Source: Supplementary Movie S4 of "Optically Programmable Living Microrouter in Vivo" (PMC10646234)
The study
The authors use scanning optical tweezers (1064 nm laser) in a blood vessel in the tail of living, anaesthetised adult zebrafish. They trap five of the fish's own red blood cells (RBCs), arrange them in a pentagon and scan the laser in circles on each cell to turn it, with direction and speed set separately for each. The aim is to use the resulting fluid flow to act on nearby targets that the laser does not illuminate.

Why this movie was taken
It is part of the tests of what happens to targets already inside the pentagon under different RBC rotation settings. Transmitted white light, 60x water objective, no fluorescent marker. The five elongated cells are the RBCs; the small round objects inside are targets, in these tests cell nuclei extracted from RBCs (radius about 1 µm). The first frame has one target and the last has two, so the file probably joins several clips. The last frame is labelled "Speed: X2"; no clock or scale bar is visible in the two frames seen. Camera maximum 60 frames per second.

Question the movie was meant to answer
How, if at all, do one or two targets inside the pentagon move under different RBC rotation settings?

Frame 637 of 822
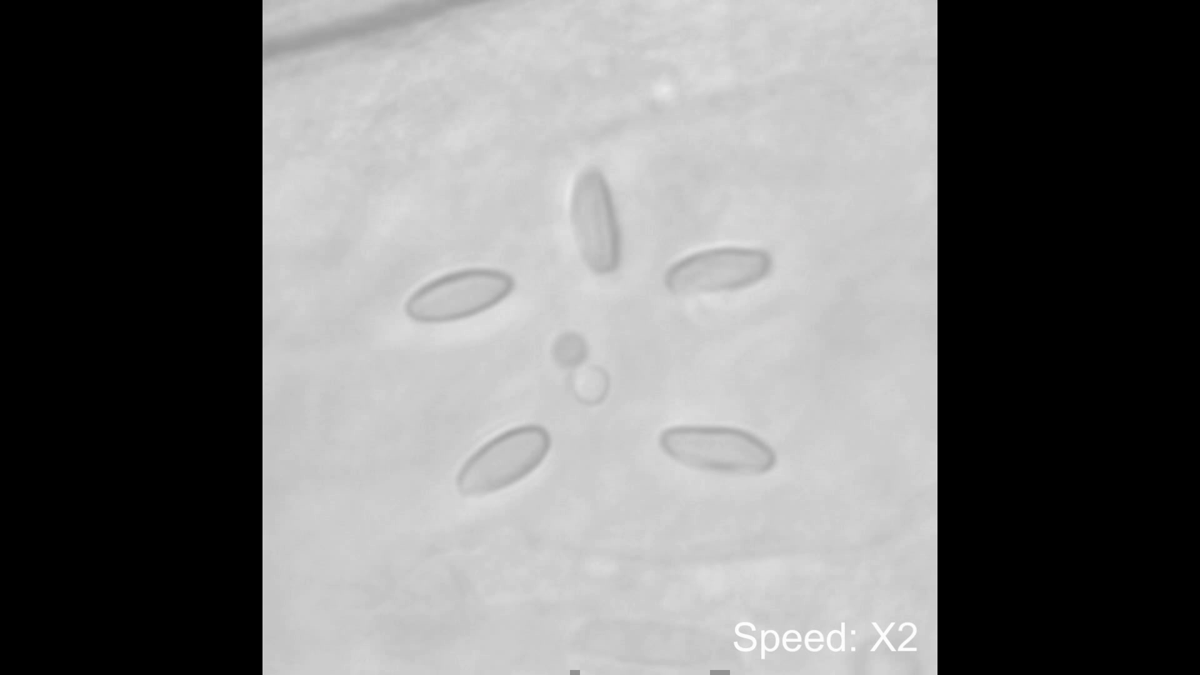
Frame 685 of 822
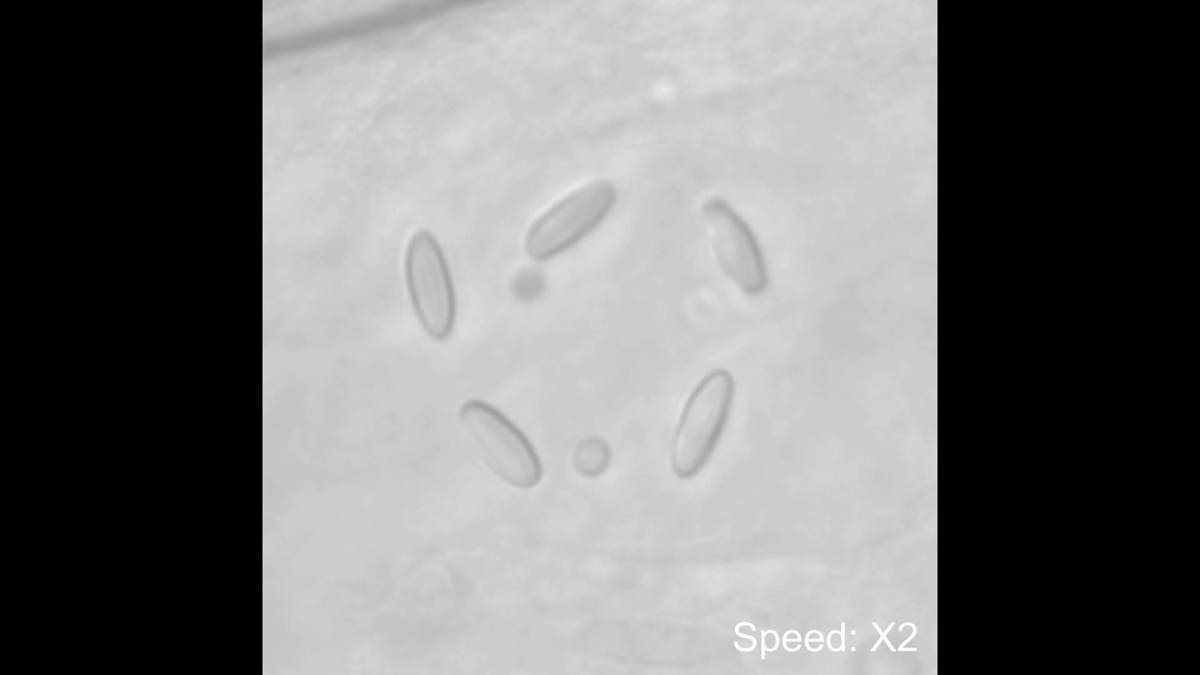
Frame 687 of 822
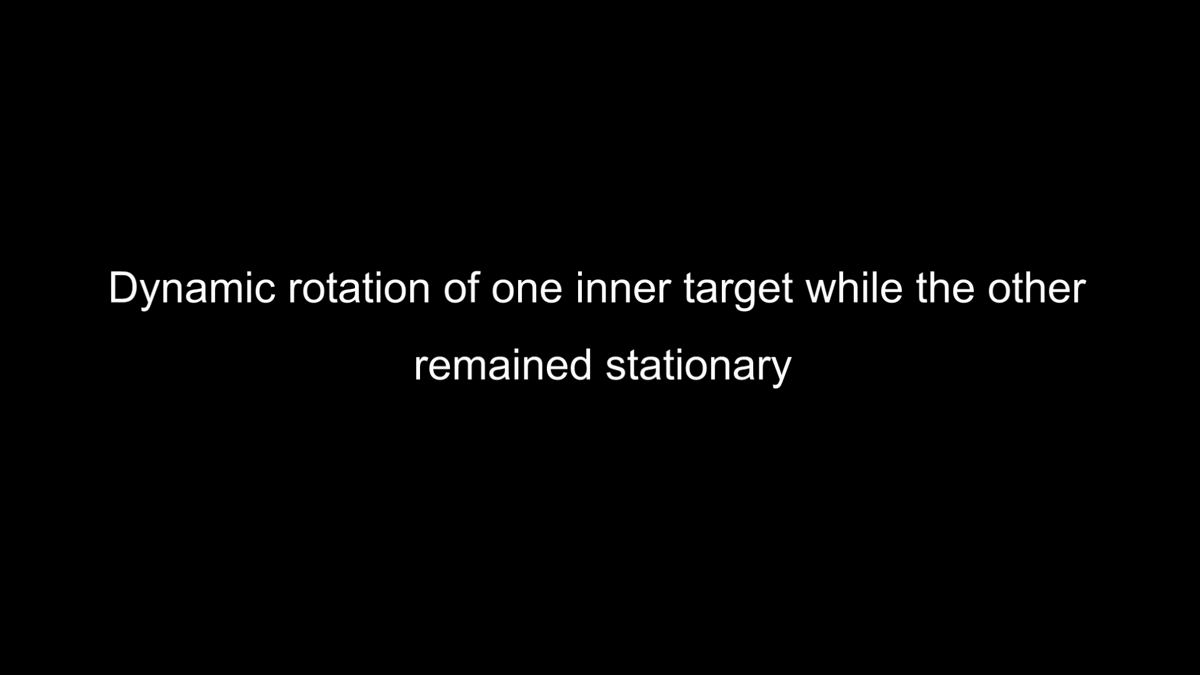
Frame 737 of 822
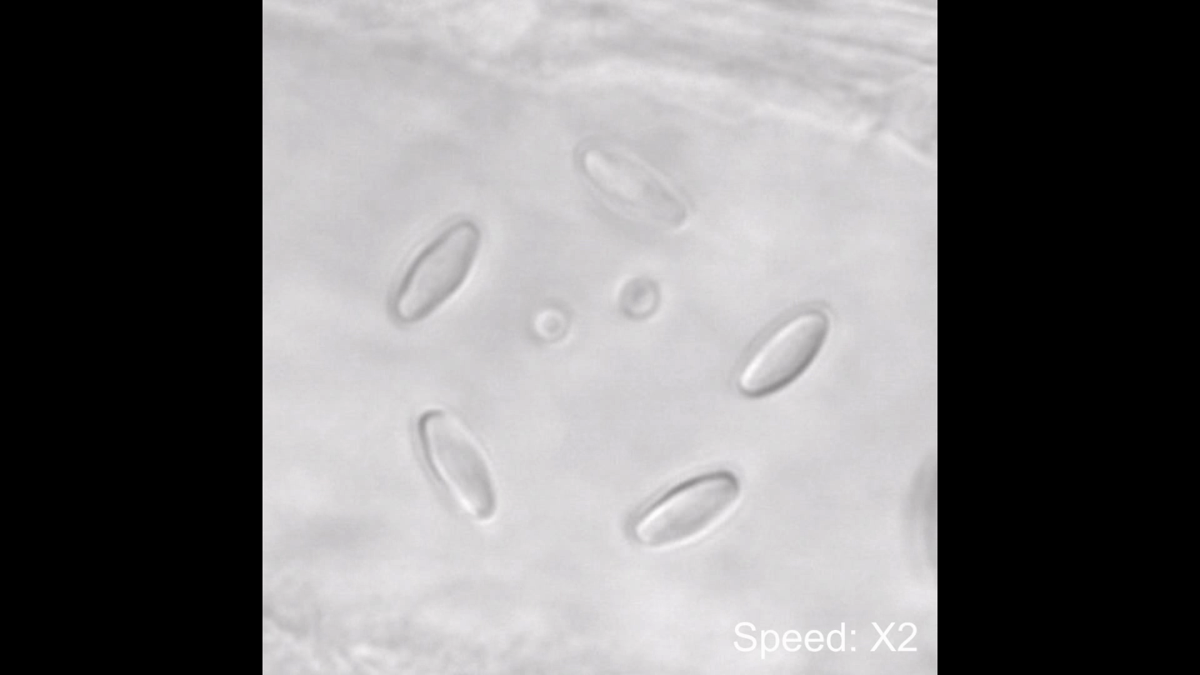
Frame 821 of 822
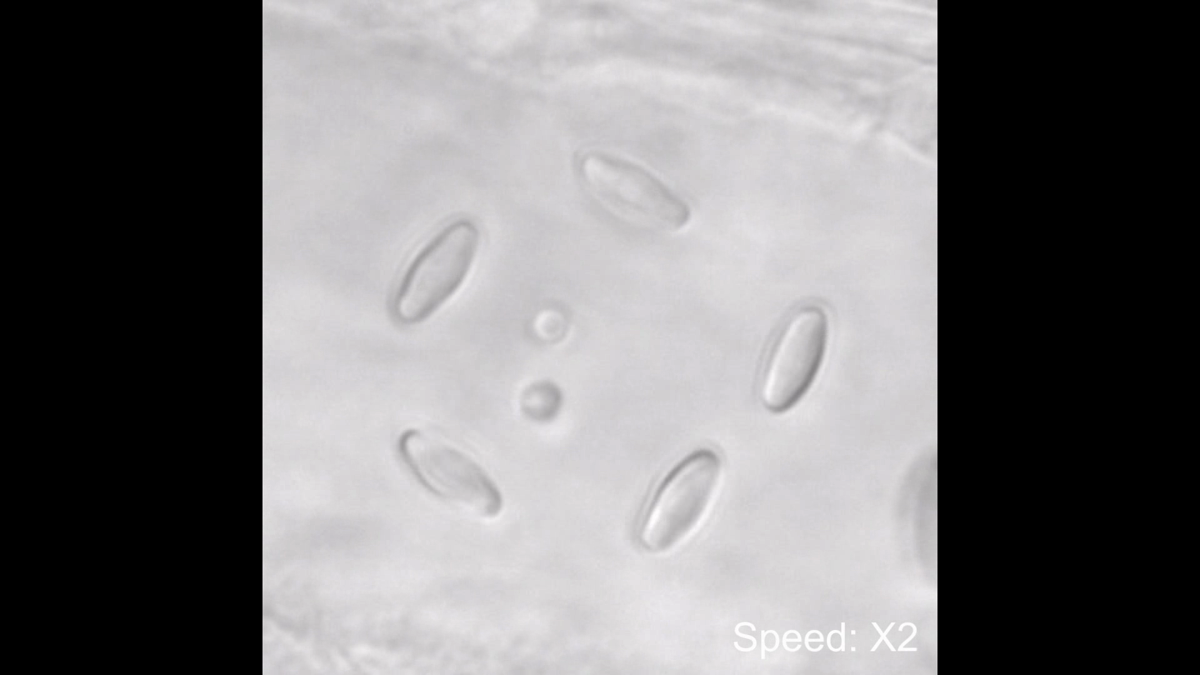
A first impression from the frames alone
The 'stationary' target is more still than a passive body in a quiet spot should be. Frames: the pale target keeps its place within about a pixel on the sheets through 84 frames, while the darker target moves around it and the heavier, trapped resting RBC shifts by a few pixels. Established knowledge: a free body about 1 µm in radius in plasma should diffuse and be nudged by each stroke, even where the mean flow vanishes. Inference: it is stuck to the vessel wall or to another surface, or held by stray laser light, so this clip may not show purely hydrodynamic control of two targets.

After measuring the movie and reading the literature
The "stationary" target seems held, not merely undisturbed
In one clip meant to show that fluid flow alone can leave one tiny particle parked while another moves round it, the parked particle wanders about ten times less than a free particle should, so something, perhaps an extra laser trap, is holding it.

What cannot be tested comes first: the files hold no laser-off period, trap map or z-stack, so what holds the target is inferred. The main claim rests on one target in one clip.

The last clip of Movie S4 is offered as a case where four rotating red blood cells move one nucleus while another rests in a quiet patch of flow. The first reader thought the resting nucleus too still. It is.

Tracked through all 43 stored frames, the pale target ends 0.9 px from its start, while its neighbour is displaced 148 px. Its mean square displacement does not grow: 0.69 px² at one interval, 0.94 px² at 32. Static copies give 0.03-0.13 px², and a slowly diffusing copy is seen to spread. So it really jitters, by about 0.03 µm, around a fixed point.

The neighbour is the control. Its random steps, 2.6-3.2 px, fit Brownian motion of a free 1 µm-radius body (1.8-3.3 px). The pale target's are about 0.5 px. None of 20,000 simulated free particles in any of eight cases was as still, even with diffusion cut tenfold, at 25 or 50 frames per second.

A stagnation area, the authors' explanation, removes drift but does not restrain diffusion (inference). The target also wobbles faintly with the cells (0.13-0.23 px, quiet phantoms up to 0.07 px), which argues against a rigid bond but not an elastic tether. The confinement would fit a weak trap of about 4 µN/m.

Movie S3 gives partial support. Of ten parked tracks, six are confined, one spreads (17 to 64 px²) and three failed. The parked targets there jitter more than the pale one. At least one waits, moves in and stops. In Movie S6 targets also seem to wait in place, by eye only.

The paper states that a target was "optically trapped" before import, and Figs S4d and S5d draw waiting targets as motionless lines without comment. It reports the stillness (Fig 3l, Fig S8), but in what I read neither measures jitter nor says whether a trap stayed on. The nearest work I opened, PMC6418258, holds targets by rotor flow with 200 Hz feedback and also describes holding one at a stagnation point while moving another. What is new here is only the measured confinement.

Verdict: the observation is confirmed; restraint by something other than flow is well supported for this one target; a trap is likelier than adhesion but unproven. The flow-driven motion of the other target is unaffected.

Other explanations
1. Adhesion or elastic tether to a wall or other surface (about 22%). For: the smallest jitter of any target measured, nearly constant focus. Against: jitter exceeds static-phantom noise and contains a stroke-locked part, so a rigid bond is unlikely; an elastic tether is not excluded. That S3 targets later move argues against permanent adhesion there, not here.
2. True stagnation area, the authors' reading, as a sufficient cause (about 4%). For: Fig S8 simulates low flow there, which may well help. Against: it does not stop diffusion; even tenfold-hindered diffusion fails in 0 of 20,000 runs.
3. Stray light from the RBC traps rather than a dedicated trap (about 3%). Against: resting RBC centre is 127 px (about 9 µm) away, other rotors 162-241 px.
4. Pasted spot, stalled playback or tracking artefact (about 1%). Against: RBCs make about 6 turns, every frame differs, the dark target is free in the same frames.

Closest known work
Nearest: PMC6418258 (opened, passages). Indirect trapping by micro-rotors, including five rotors in a ring and one target held at a flow stagnation point while another is moved. Differs: 200 Hz feedback counters Brownian motion, leaving s.d. 79 nm for a 5 µm-radius bead; here an open-loop rotor pattern would have to hold a 1 µm-radius body to about 32 nm.
PMC10646234 (source, opened): same clip, read as a stagnation area.
PMC7375249 (opened, passages): same group's RBC switch in zebrafish; RBCs trapped in a pentagon-like pattern and released by lowering power; no stationary-nucleus test in the passages read.
PMC4802177 (abstract only): optical trapping of cells and particles in zebrafish, adhesion also probed.
Left as new: only the measurement that this target is confined beyond what flow can explain. That a trapped or tethered particle shows a flat MSD is textbook.

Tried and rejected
- First tracker gave no output; replaced.
- Bead model of four rotating ellipsoids and one fixed: predicted 54 px of drift for the pale target (40-103 px for starts 30 px away), but ended the dark target at (375,658) against the observed (397,531) and under-predicted its wobble. Not evidence.
- Top RBC angle tracked poorly (-25.7 against -52 degrees per kept frame); its phase showed no significant link to the pale target (p 0.15-0.87), while R3, R4 and R5 did at the full-turn harmonic (p up to 0.03) but not at the half-turn harmonic.
- The pale wobble at the stroke frequency is small and has one clip behind it.
- S3: several tracks in a check slipped; in a check TLout, Rout and o433 failed, and in2 rose, against the reading. o433 had looked steady in a check (s.d. 1-2 px to about frame 1250). Tracks after release are not quantified.
- Defocus as a wall test: pale core contrast varies less than dark (s.d. 1.8 against 3.2), but no z calibration exists.

